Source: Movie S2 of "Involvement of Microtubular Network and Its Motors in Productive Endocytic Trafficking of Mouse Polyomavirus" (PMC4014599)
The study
The authors follow MPyV, a small non-enveloped DNA virus that replicates in the cell nucleus, inside cultured mouse 3T6 fibroblasts. They use live imaging, particle tracking, cytoskeletal drugs and dominant-negative proteins to test what microtubules, their motors and endosomal compartments do in virus transport and infection.

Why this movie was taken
It is part of the basic description of virus in living cells, at a later time than the companion movie. The cells stably express EGFP-tubulin (green, microtubules and free tubulin). The virus particles carry a red dye; the label in the frames says AF546-MPyV, while the caption says AF594. Red over green looks yellow. Virus was added at about 1,000 particles per cell at 37°C; no drug or inhibitor is mentioned. Single panel, time-lapse confocal microscopy, about 3 h after infection, one frame every 6 s, 39 frames (about 4 min). No clock is printed. Scale bar 10 µm.

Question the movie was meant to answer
Where in the cell is the virus signal at this time after infection, and does its distribution change during filming?

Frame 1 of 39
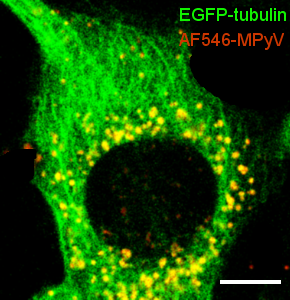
By about 3 h after infection, this 3T6 fibroblast has already gathered most of its visible virus around the nucleus. From other work, MPyV binds sialylated gangliosides, enters by endocytosis and passes through acidifying endosomes to the ER, before its genome reaches the nucleus. Endosomes usually travel inward on microtubules with dynein and outward with kinesins, so the movie asks whether the virus pool is still being delivered and redistributed or has settled.

EGFP-tubulin shows an intact array, with filaments running from the perinuclear cytoplasm into a dense bundle in the cell's extension; the nucleus excludes tubulin and appears dark. The MPyV dye crowds along the nuclear rim in spots up to about 1 µm or more across. A virion is only about 45 nm wide, so the large spots are probably endosomes holding many particles, or clustered vesicles, though no compartment marker confirms this. Smaller, sparser spots remain toward the periphery, perhaps later arrivals still in transit.

Virus overlaps tubulin nearly everywhere, but tubulin fills the cytoplasm, so overlap does not prove attachment to microtubules. Faint spots within the nuclear outline could lie above or below the nucleus and do not establish nuclear entry. A single frame cannot reveal movement.

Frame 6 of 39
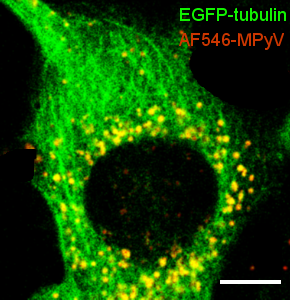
Over about 30 s, the MPyV pool holds its place around the nucleus, but a few carriers leave it or move away from it. A faint virus-bearing spot separates from the tip of a perinuclear group and travels about 2 µm outward in roughly 24 s, in steps that all point away from the nucleus. Two isolated carriers farther out also shift about 1.3–1.6 µm away from it. Neighbouring spots hardly move, so this is not cell drift; kinesin-driven endosomes are the likeliest explanation, although no motor is labelled and tethers or moving microtubules could contribute.

The other peripheral spots mostly shift half a micrometre or less, with no clear sustained run toward the nucleus, which weakens my suggestion that they are late arrivals on their way in. Fast trips could be missed at 6 s sampling. Beside the nucleus, crowded spots only change neighbours and outline: a large round spot on the rim gives way to a lobed group, and separation, focus changes and true fission cannot be told apart. The microtubule array remains intact, so lack of tracks is an unlikely reason for the stillness. Several faint spots over the nucleus barely move, which still does not place them inside it.

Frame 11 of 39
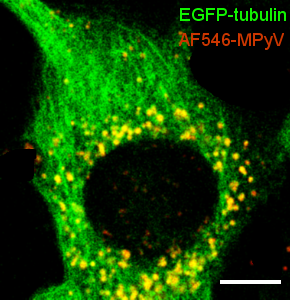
At least one virus-bearing structure is still heading inward, although the pool as a whole stays put. In the cytoplasm between the cell's extension and the nucleus, an isolated MPyV spot creeps about 1.3 µm nucleusward over 30 s, mostly in small steps with one larger one. Its neighbours shift much less and not in concert, so this is not simply the cell or field drifting.

That average, roughly 0.04 µm/s, is far below the 0.5–1 µm/s typical of dynein runs in other systems. The carrier is probably an endosome making brief, interrupted motor-driven steps, or being carried by slow cytoplasmic or microtubule movement; 6 s sampling cannot separate these. It qualifies my earlier doubt: slow inward progress occurs, but looks uncommon.

Around the nucleus, crowded spots keep regrouping locally. On the flank, two adjoining spots now appear as one elongated body, which could be close contact rather than fusion. No net redistribution is evident.

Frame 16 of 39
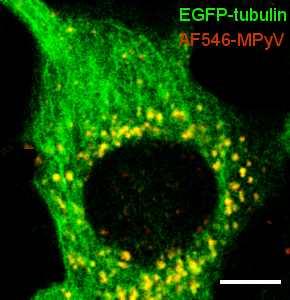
MPyV carriers remain mobile, but their movements still do not shift the virus pool. An isolated spot between the cell's extension and the nucleus first moves sideways toward the cell margin, then turns toward the nuclear end of the cell and pauses, a net displacement of about 1.5 µm in 30 s. A fainter neighbour, if it is one spot throughout, shifts about as far but ends roughly 0.8 µm farther from the nucleus. These bent, stop-start and opposed paths would fit endosomes switching tracks or motors, although individual microtubules cannot be followed well enough here to show a switch. Slow travel in this region is therefore not simply inward delivery.

On the flank beside the nucleus, a virus-bearing structure now lies elongated along the local microtubule bundle. It may be a carrier stretched along a track, or neighbouring vesicles lined up on one. Around the nucleus, dense groups tighten and loosen while keeping their places, consistent with mostly confined late-stage carriers. The spots over the nucleus show no accumulation.

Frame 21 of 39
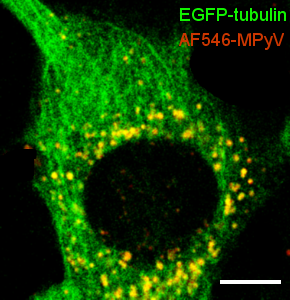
The MPyV pool stays perinuclear while individual carriers make short, hesitant movements, so local traffic continues without visibly changing the overall distribution. Near the cell margin between the extension and the nucleus, a faint carrier moves about 1.4 µm nucleusward, roughly 1 µm of it within the first 6 s and the rest as a slow creep, which fits a brief dynein-driven pull. A virus-bearing spot at the base of the cell's extension is displaced about 1.7 µm, but if it is one spot throughout, only about 0.7 µm of this brings it closer to the nucleus; it edges inward, slips back, then makes its largest hop, about 1 µm, mainly sideways. On the opposite side of the nucleus, an outlying carrier creeps about 1 µm inward, which motor pulling or slow cytoplasmic movement could explain.

The elongated structure on the flank now appears as several separate spots along the microtubule bundle. That favours neighbouring vesicles lined up together over my alternative of one stretched carrier, although breakup of a tubule cannot be excluded. Dense perinuclear groups only regroup, and the faint spots over the nucleus do not accumulate, so there is still no visible sign of bulk delivery into it.

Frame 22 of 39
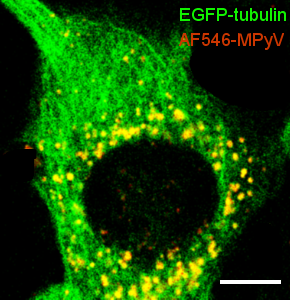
The MPyV pool again holds its place around the nucleus over this 6 s step, and local traffic still runs both ways. The virus-bearing spot at the base of the cell's extension moves about 0.7 µm back, undoing most of its last sideways hop. Such a reversal would fit an endosome carrying both dynein and kinesin, though loose tethering could do the same.

On the nuclear side facing the extension, a small spot at the outer edge of a dense group appears about 0.7 µm farther out, beside a neighbour. It may be a carrier pulled briefly from the cluster, but crowding leaves its identity uncertain. On the flank, two neighbouring spots now touch, without evidence of fusion.

Tubulin and virus both become about 20% brighter in this single step, after fading slowly together until now. An equal, cell-wide jump points to detection or display settings rather than focus, so the stronger overlap does not show new microtubule growth or virus attachment.

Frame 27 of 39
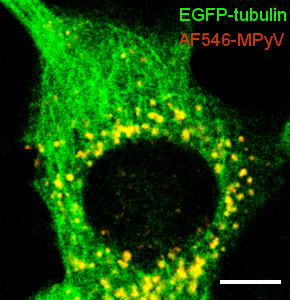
Individual MPyV carriers keep moving back and forth without shifting the perinuclear pool. In the cytoplasm between the extension and the nucleus, near the cell margin, an isolated virus-bearing spot advances toward the nuclear end of the cell by about 1.5 µm in 18 s, then slides back roughly half that distance. If it is one carrier throughout, this is a clearer reversal than the one at the extension's base, which now stays nearly in place. Dynein and kinesin alternating on one endosome could produce it, as could recoil on a tether or a moving microtubule.

Beside the nucleus, small spots draw together next to a bright pair, while on the opposite side of the cell from the extension, scattered spots along the bundled flank gather into a tighter group. Clustering or docking is likely, but fusion is unproven. Microtubules persist, and the faint spots over the nucleus still show no build-up.

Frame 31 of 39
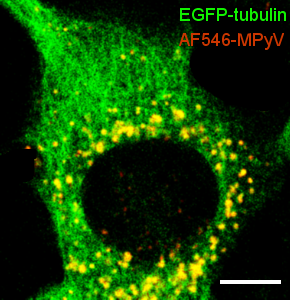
Over these 24 s, the perinuclear MPyV pool stays put while its carriers pair, separate and regroup. On the nuclear side facing the extension, two adjoining bodies draw into one compact spot, consistent with tight endosome docking or fusion, though overlap in depth would look the same. Contacts also come apart: a touching pair near the margin separates from about 1 to nearly 2 µm. The group I described gathering on the far flank loosens into at least two bodies, favouring reversible clustering there over fusion.

Single carriers still travel both ways. One near the margin hovers, then shifts about 1 µm toward the extension within a single 6 s step, while a more central one creeps about 0.8 µm nucleusward. Brief kinesin- and dynein-driven pulls could explain this, as could moving microtubules.

Between the margin and the nucleus, a thin strand of virus dye several micrometres long now links spots, either an endosomal or ER tubule carrying virus, or particles lined up on one track. Tubulin dims gradually, as bleaching would produce, while its filaments remain, so there is no sign of depolymerization. Faint spots over the nucleus do not accumulate.

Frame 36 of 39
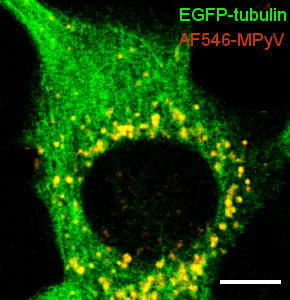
The MPyV pool stays perinuclear, but one carrier now makes the clearest inward trip so far. In the cytoplasm between the extension and the nucleus, an isolated virus-bearing spot travels about 2.6 µm nucleusward in 30 s, covering most of that in the first 12 s at roughly 0.15 µm/s, then slowing almost to a stop. Another spot, lying closer to the nucleus on nearly the same line, meanwhile creeps about 0.8 µm outward, while a neighbouring pair barely moves. Opposed motion so close together argues against cell drift or bulk cytoplasmic flow, and favours individually driven endosomes, probably pulled by dynein one way and kinesin the other, though the motors are not labelled. On the far flank, an outlying carrier also steps more than 1 µm nucleusward in 12 s.

Near the margin, the thin strand of virus dye curves into a hook, about 4 µm long, and stays recognisable for most of the interval. Such persistence favours a tubule or a line of particles over a carrier blurred by motion. Next to the nucleus, a broad, lobed body narrows and lengthens away from the rim, which could be clustered vesicles rotating or one endosome being tugged. The long trip ends short of the dense perinuclear groups, and the faint spots over the nucleus still do not accumulate.

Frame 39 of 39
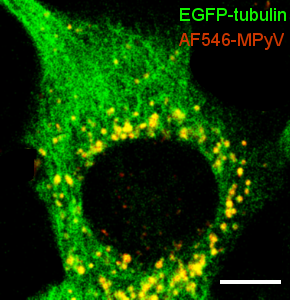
Over the last 18 s, MPyV carriers keep moving individually while the perinuclear pool stays in place. In the cytoplasm between the extension and the nucleus, one isolated carrier moves about 1.1 µm nucleusward, half of it in the first 6 s, while its neighbour retreats about 0.8 µm outward. These are the two that barely moved while the long inward trip took place, so resting endosomes can start again, each in its own direction, as expected if they carry opposing motors. The long-trip carrier now stays almost where it stopped, and the one that had crept outward drifts under half a micrometre farther the same way; neither clearly reverses. Cell drift would not separate such neighbours.

Near the cell margin, an elongated body becomes two spots about 1.2 µm apart, more likely neighbours parting than fission. On the flank, the hooked strand gives way to separate spots, by tubule breakup, dispersal of a row of particles or movement out of the plane, and a spot there carries a short tail in the last frame. The dense rim group resolves into rounder bodies without leaving the nucleus.

Across the roughly 4 min filmed, local two-way traffic produces no visible net redistribution, and no virus build-up appears over the nucleus. Single virions or released genomes could still escape detection.

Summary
MPyV enters 3T6 fibroblasts by endocytosis and, from other work, travels in endosomes along microtubules toward the ER and nucleus (PMC7019765), collecting in late endosomes or lysosomes on the way (PMC2685006). At the first frame, about 3 h after infection, most visible virus already crowds around the nucleus, probably in multi-particle endosomes. It keeps that distribution for the whole 228 s: about three quarters of the dye lies within 6 µm of the nuclear outline at the start and at the end. Individual carriers move both ways. By 30 s, one leaves a perinuclear group and runs about 2 µm outward, and two isolated ones also shift outward. Others advance about 1.3 µm nucleusward by 60 s and 1.4 µm by 120 s. One moves sideways by 90 s, and another advances and slides back by 156 s. The clearest inward trip covers about 2.6 µm between 180 and 210 s, while a neighbour creeps outward. Between 210 and 228 s, a different pair, still until then, moves apart in opposite directions. Dynein and kinesin sharing endosomes would explain this, but no motor is labelled. Perinuclear groups pair, loosen and regroup in place, and a thin virus-bearing strand about 4 µm long appears on the flank before giving way to separate spots. Microtubules persist; both labels fade gradually and jump together by about 20% at 126 s, an imaging change rather than biology. Faint spots over the nucleus never build up.

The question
The virus signal lies mainly around the nucleus, densest on the side facing the extension and on the opposite side, with sparser spots toward the periphery. The overall distribution does not visibly change during filming. Frames 1, 11, 22, 31 and 39 show this, while frames 6, 27, 36 and 39 show the local two-way movement within it. The small signal at the base of the extension, only about 2% of that around the nucleus, falls by about a third in the first two minutes; inward transport, focus, fading or slight cell movement could explain it. The movie answers clearly for bulk signal in this one cell and focal plane, over about 4 min. It answers only partly otherwise: the compartment is unmarked, overlap with tubulin does not prove attachment, and the dye cannot reveal released genomes or exclude rare nuclear entry.

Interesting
1. Carriers in tubulin-poor cytoplasm beside the nucleus show tubulin-channel signal above their surroundings, equal to about half their dye signal. The dim spots over the nucleus show a similar proportion, whereas the few spots outside the cell show much less. This could mean tubulin on endosomes or lysosomal autofluorescence; simple dye bleed-through fits less well, although the outside spots are few and dim. Confidence: moderate for the pattern, low for the cause. Test with dye-only and uninfected controls, plus lysosome markers.

2. Virus forms dense groups on opposite nuclear sides, rather than one obvious focus. Endosomes may be held at several sites, perhaps by ER contacts, instead of gathering only at the centrosome; in other cells the ER protein RNF26 retains endosomes in a slow perinuclear cloud (PMC4930482). Confidence: moderate for the arrangement, low for the mechanism. Test with centrosome, Rab7 and ER markers in z-stacks.

3. A few faint spots over the nucleus, notably near its rim away from the extension, seem to persist in nearly fixed positions, while others come and go. They could be carriers held above or below the nucleus or in envelope folds, or nuclear virus. Confidence: moderate for persistence, low for location. Test with a lamin marker, z-stacks and electron microscopy.

